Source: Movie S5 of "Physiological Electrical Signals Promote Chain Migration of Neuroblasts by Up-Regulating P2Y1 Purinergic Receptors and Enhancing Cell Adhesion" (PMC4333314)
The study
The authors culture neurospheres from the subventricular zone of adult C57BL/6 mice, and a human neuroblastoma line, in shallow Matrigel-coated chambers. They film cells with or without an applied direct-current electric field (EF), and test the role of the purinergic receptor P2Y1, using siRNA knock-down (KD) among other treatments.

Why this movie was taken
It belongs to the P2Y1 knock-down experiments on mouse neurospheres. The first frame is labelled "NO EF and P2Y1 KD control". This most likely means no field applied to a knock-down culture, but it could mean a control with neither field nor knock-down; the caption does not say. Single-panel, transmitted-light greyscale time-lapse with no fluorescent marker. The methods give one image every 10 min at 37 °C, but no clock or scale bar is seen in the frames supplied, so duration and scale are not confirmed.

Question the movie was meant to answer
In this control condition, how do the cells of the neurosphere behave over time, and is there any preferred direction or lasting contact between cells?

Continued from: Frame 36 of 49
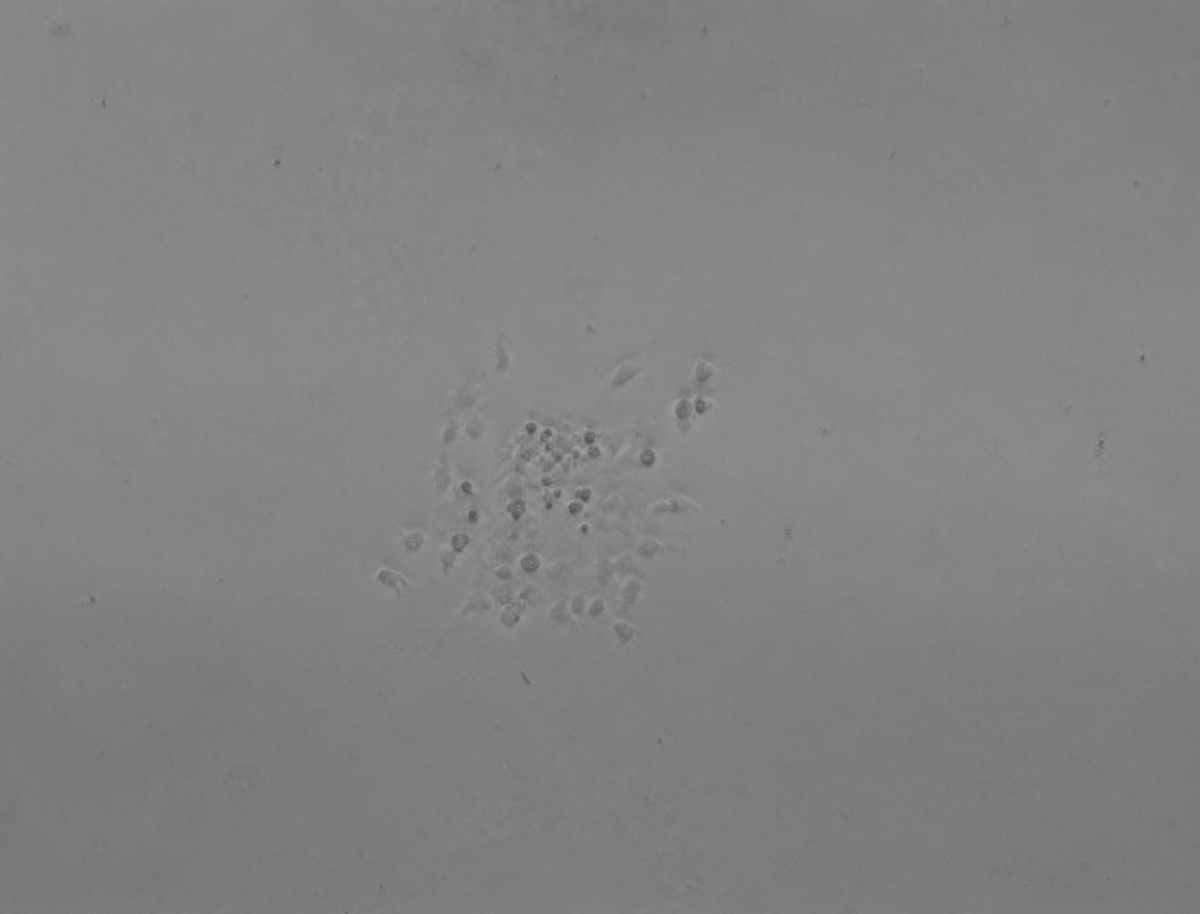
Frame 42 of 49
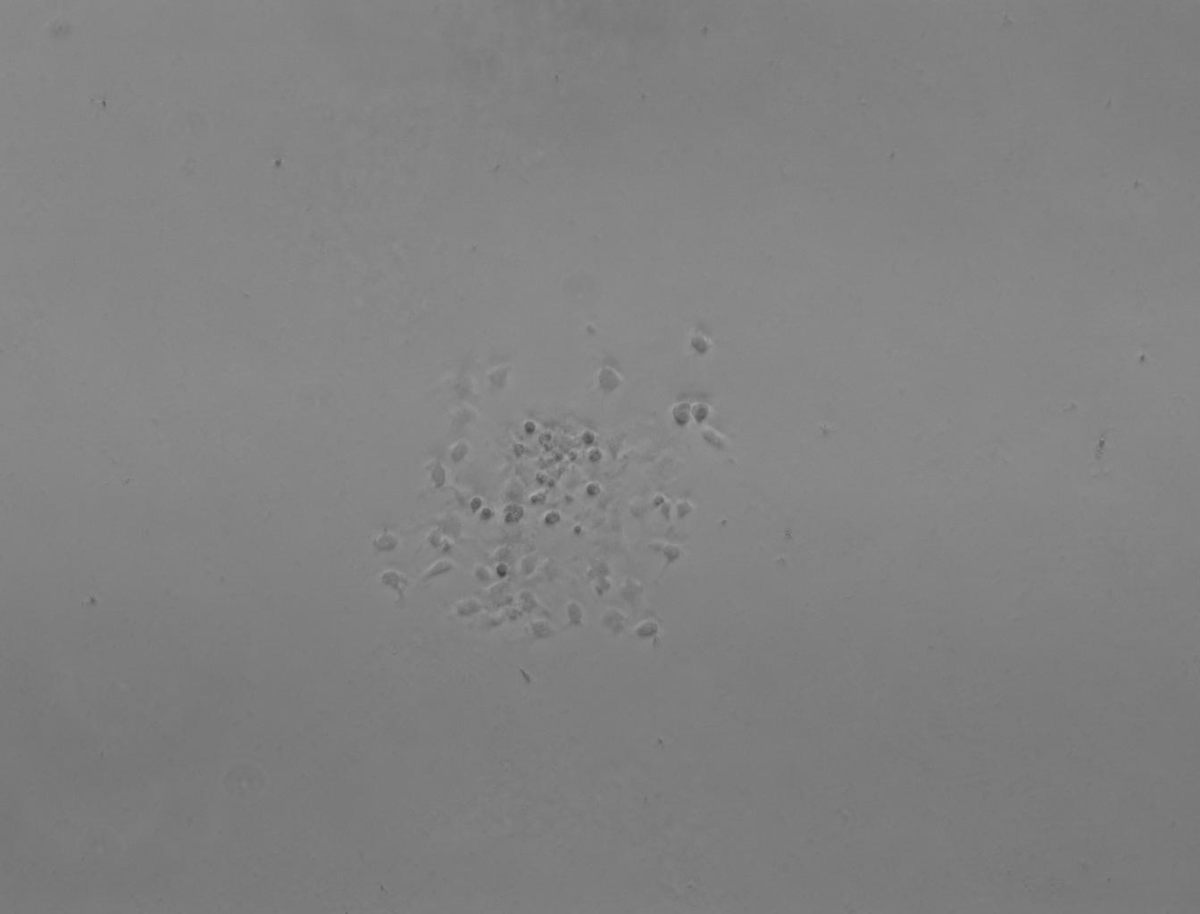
Two large round cells now give the movie's best candidates for division. The one at the left of the cluster becomes lobed, then two bodies joined by a narrow neck, then two separate bodies moving apart. The one below the compact core holds its shape longer, then two lobed bodies sit in its place and grow paler as they flatten. Rounding, a blebbing surface and a pair fit mitosis and cytokinesis. Both had looked round for about an hour or more, however, which seems long for mitosis, no chromosomes are labelled, and neighbours lie close enough to confuse. The big round right-flank cell also turns lobed but flattens into a process-bearing shape with no clear pair, so rounding has more than one outcome.

At the upper right, the cell that left the trio moves farther away while two stay paired. The spindle that had slipped beneath them stays partly hidden, then probably re-emerges on their lower side. Some contacts persist while others dissolve.

At the lower left, the leader is a compact body with a tail and scarcely advances. A neighbour moves out alongside it, and the follower, after its retreat, elongates again into an outward-pointing spindle.

The lower-right cell moves outward while an upper-left cell retracts inward, so no shared direction emerges.

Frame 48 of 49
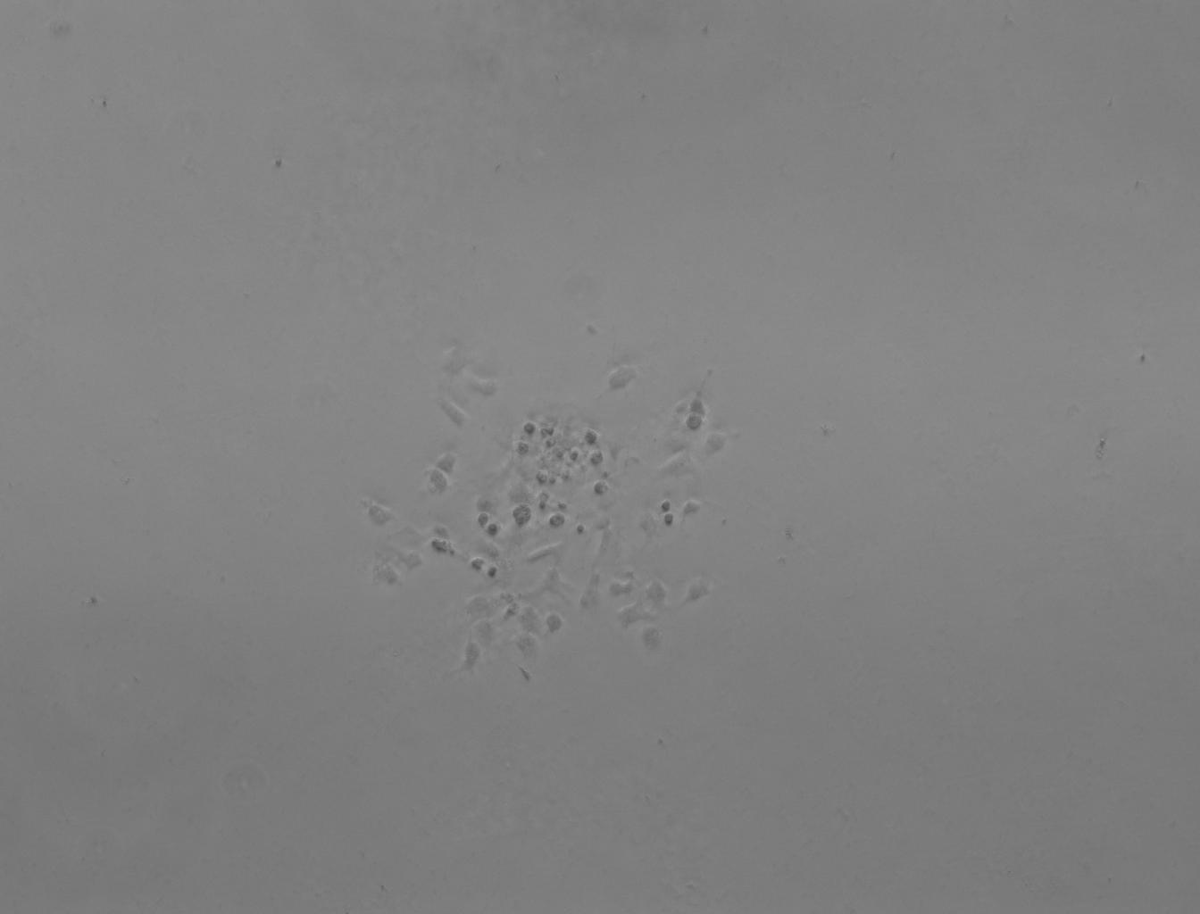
The neurosphere's cells remain motile to nearly the end of the record, and contacts stay reversible. At the upper right, the cell that had left the pair turns back, elongates and reaches it, trailing a thin process on its far side. The pair first tilts from side by side to diagonal; its upper member then thins out of view as the newcomer takes that place. A partner has therefore probably been exchanged, though overlap could hide it. The return fits repolarisation, with local adhesion, attraction or chance as causes.

The lower-right cell reverses its downward heading and curves up and outward, while others push from the lower margin. At the lower left, the follower approaches the nearly stationary leader a second time, but the neighbour beside them moves upward, so no stable chain forms. Just inward, a cell that had stretched outward recoils onto a dark neighbour, and both collapse into one dense, lobed mass. They may be dying or simply piling up.

On the right flank, two bodies already side by side press together, then become two small, round, dark bodies. Division is not needed to explain the pair; rounding up or condensation in dying cells fits.

The compact core persists. Dispersal is uneven and roughly radial, with no shared direction. P2Y1's contribution cannot be judged here.

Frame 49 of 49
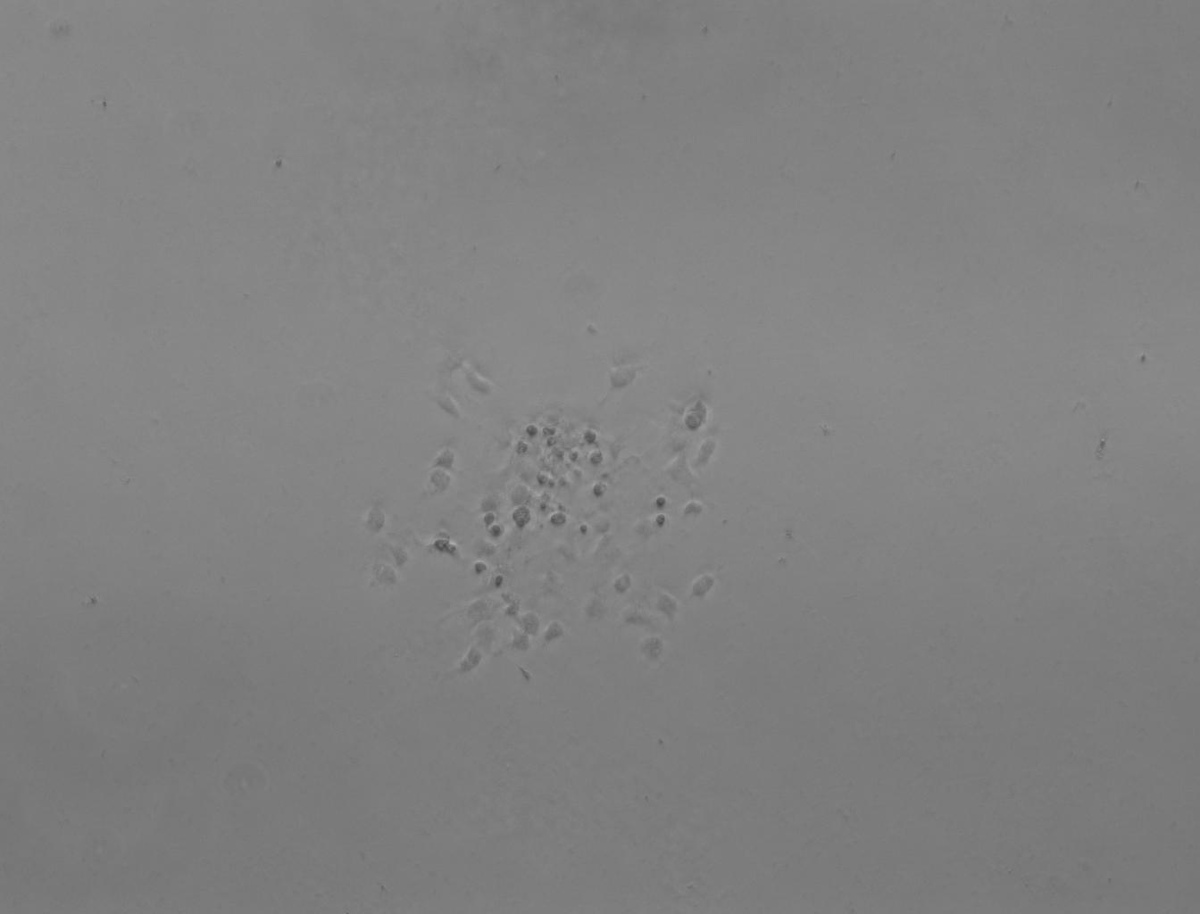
The neurosphere's cells are still remodelling contacts in the final interval. At the upper right, the returned cell and its partner pack into one compact, overlapping unit, and the long thin process on its far side is no longer visible. A small bead stays where its tip had been, so the process may have thinned or snapped, leaving its attached tip, or retracted only in part. The contact is too recent to call stable. A neighbour just below elongates and closes on the flat, process-bearing cell beside it.

On the right flank, the two small dark bodies separate slightly, leaving a clear gap. They are distinct bodies, but since both came from neighbours already in contact, rounding up or death fits better than a fresh division. The dense mass at the left stays dark and compact, which suits dying cells but does not prove it.

At the lower left, the spindle again edges toward its nearly stationary neighbour. Nearer the core, a spindle and a branched cell can no longer be made out; focus is unchanged, so flattening or a change of shape is likelier. The core and outer margin barely change, so the record ends with local, reversible rearrangement, no shared direction, and no evidence that motility has stopped.

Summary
Subventricular-zone neurosphere cells probably spread when integrin grip on Matrigel outweighs cell-cell adhesion. A leading process extends, then actomyosin contraction probably draws up the soma; the molecules were not imaged. If the 10-minute interval applies, the record spans about 8 h.

At frame 1 the sphere was attached and compact. Its rim loosened by frame 2, and its flanks dispersed by frame 8 (about 1 h 10 min). By frame 12 (1 h 50 min) cells were leaving individually, the left-hand one with a process preceding its soma. The lagging upper margin released cells by frame 18 (2 h 50 min), and one cell there jumped outward in a single interval between frames 19 and 20.

The cluster had grown to a little over twice its starting width and height by frame 24 (3 h 50 min), then expanded much more slowly, chiefly at its lower margin. Cells nevertheless kept elongating, pausing, rounding and reversing. Contacts formed and broke through frames 30–42 (4 h 50 min–6 h 50 min): a lower-left follower bridged to its leader at frame 33 and then drew back. An upper-right cell left its partners and returned by frame 48 (7 h 50 min). The compact core persisted. Two round cells gave way to pairs of bodies between frames 36 and 40, which suggests division without proving it.

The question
Partly answered. The cells disperse outward individually, in bouts, without one shared direction: the flanks and lower margin lead by frame 12, the upper margin follows by frame 18, and cells surround the core in frames 24–49. This is clear qualitatively, but spread is uneven, only a few cells could be followed, and one neurosphere cannot exclude a weak bias.

Lasting contact is less clear. Most associations rearrange, including the lower strand lost by frame 30 and the lower-left contact lost by frame 34, while an upper-right group persists with changing partners from frames 18–49. No stable chain is seen. Soft focus hides thin contacts in frames 2–30. The ambiguous label and absent comparison prevent any conclusion about P2Y1.

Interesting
1. Expansion slows after about frame 24 although cells remain motile. Falling crowding, weak persistence, retreat after contact, or attraction to neighbours could each contain them; a random walk also slows spread. The slowing is fairly certain, its cause is not. Track nuclei, compare persistence with a random-walk model, and vary sphere size or perfuse the medium to remove secreted cues.

2. Upper-right cells separate and regroup, most clearly between frames 42 and 49, when a returning cell probably replaced one partner, whereas the lower-left follower touched its leader, retreated and approached again. This could reflect selective adhesion, local attraction, repulsion on contact, or chance. Confidence in the movements is moderate, in attraction low. Label cells sparsely, image faster, compare re-encounter rates with simulations, and block N-cadherin or remove polysialic acid from NCAM.

3. Small, dark, compact bodies persist in the core while flat cells surround it; two round cells become pairs by frames 39–40, while the dark pair at frame 49 came from neighbours already in contact. The dark bodies may be dying cells, rounded progenitors or recent daughters. Their persistence is clear, their identity is not. Combine live caspase and membrane-integrity dyes with a nuclear reporter, then stain for phospho-histone H3, Sox2 and doublecortin.

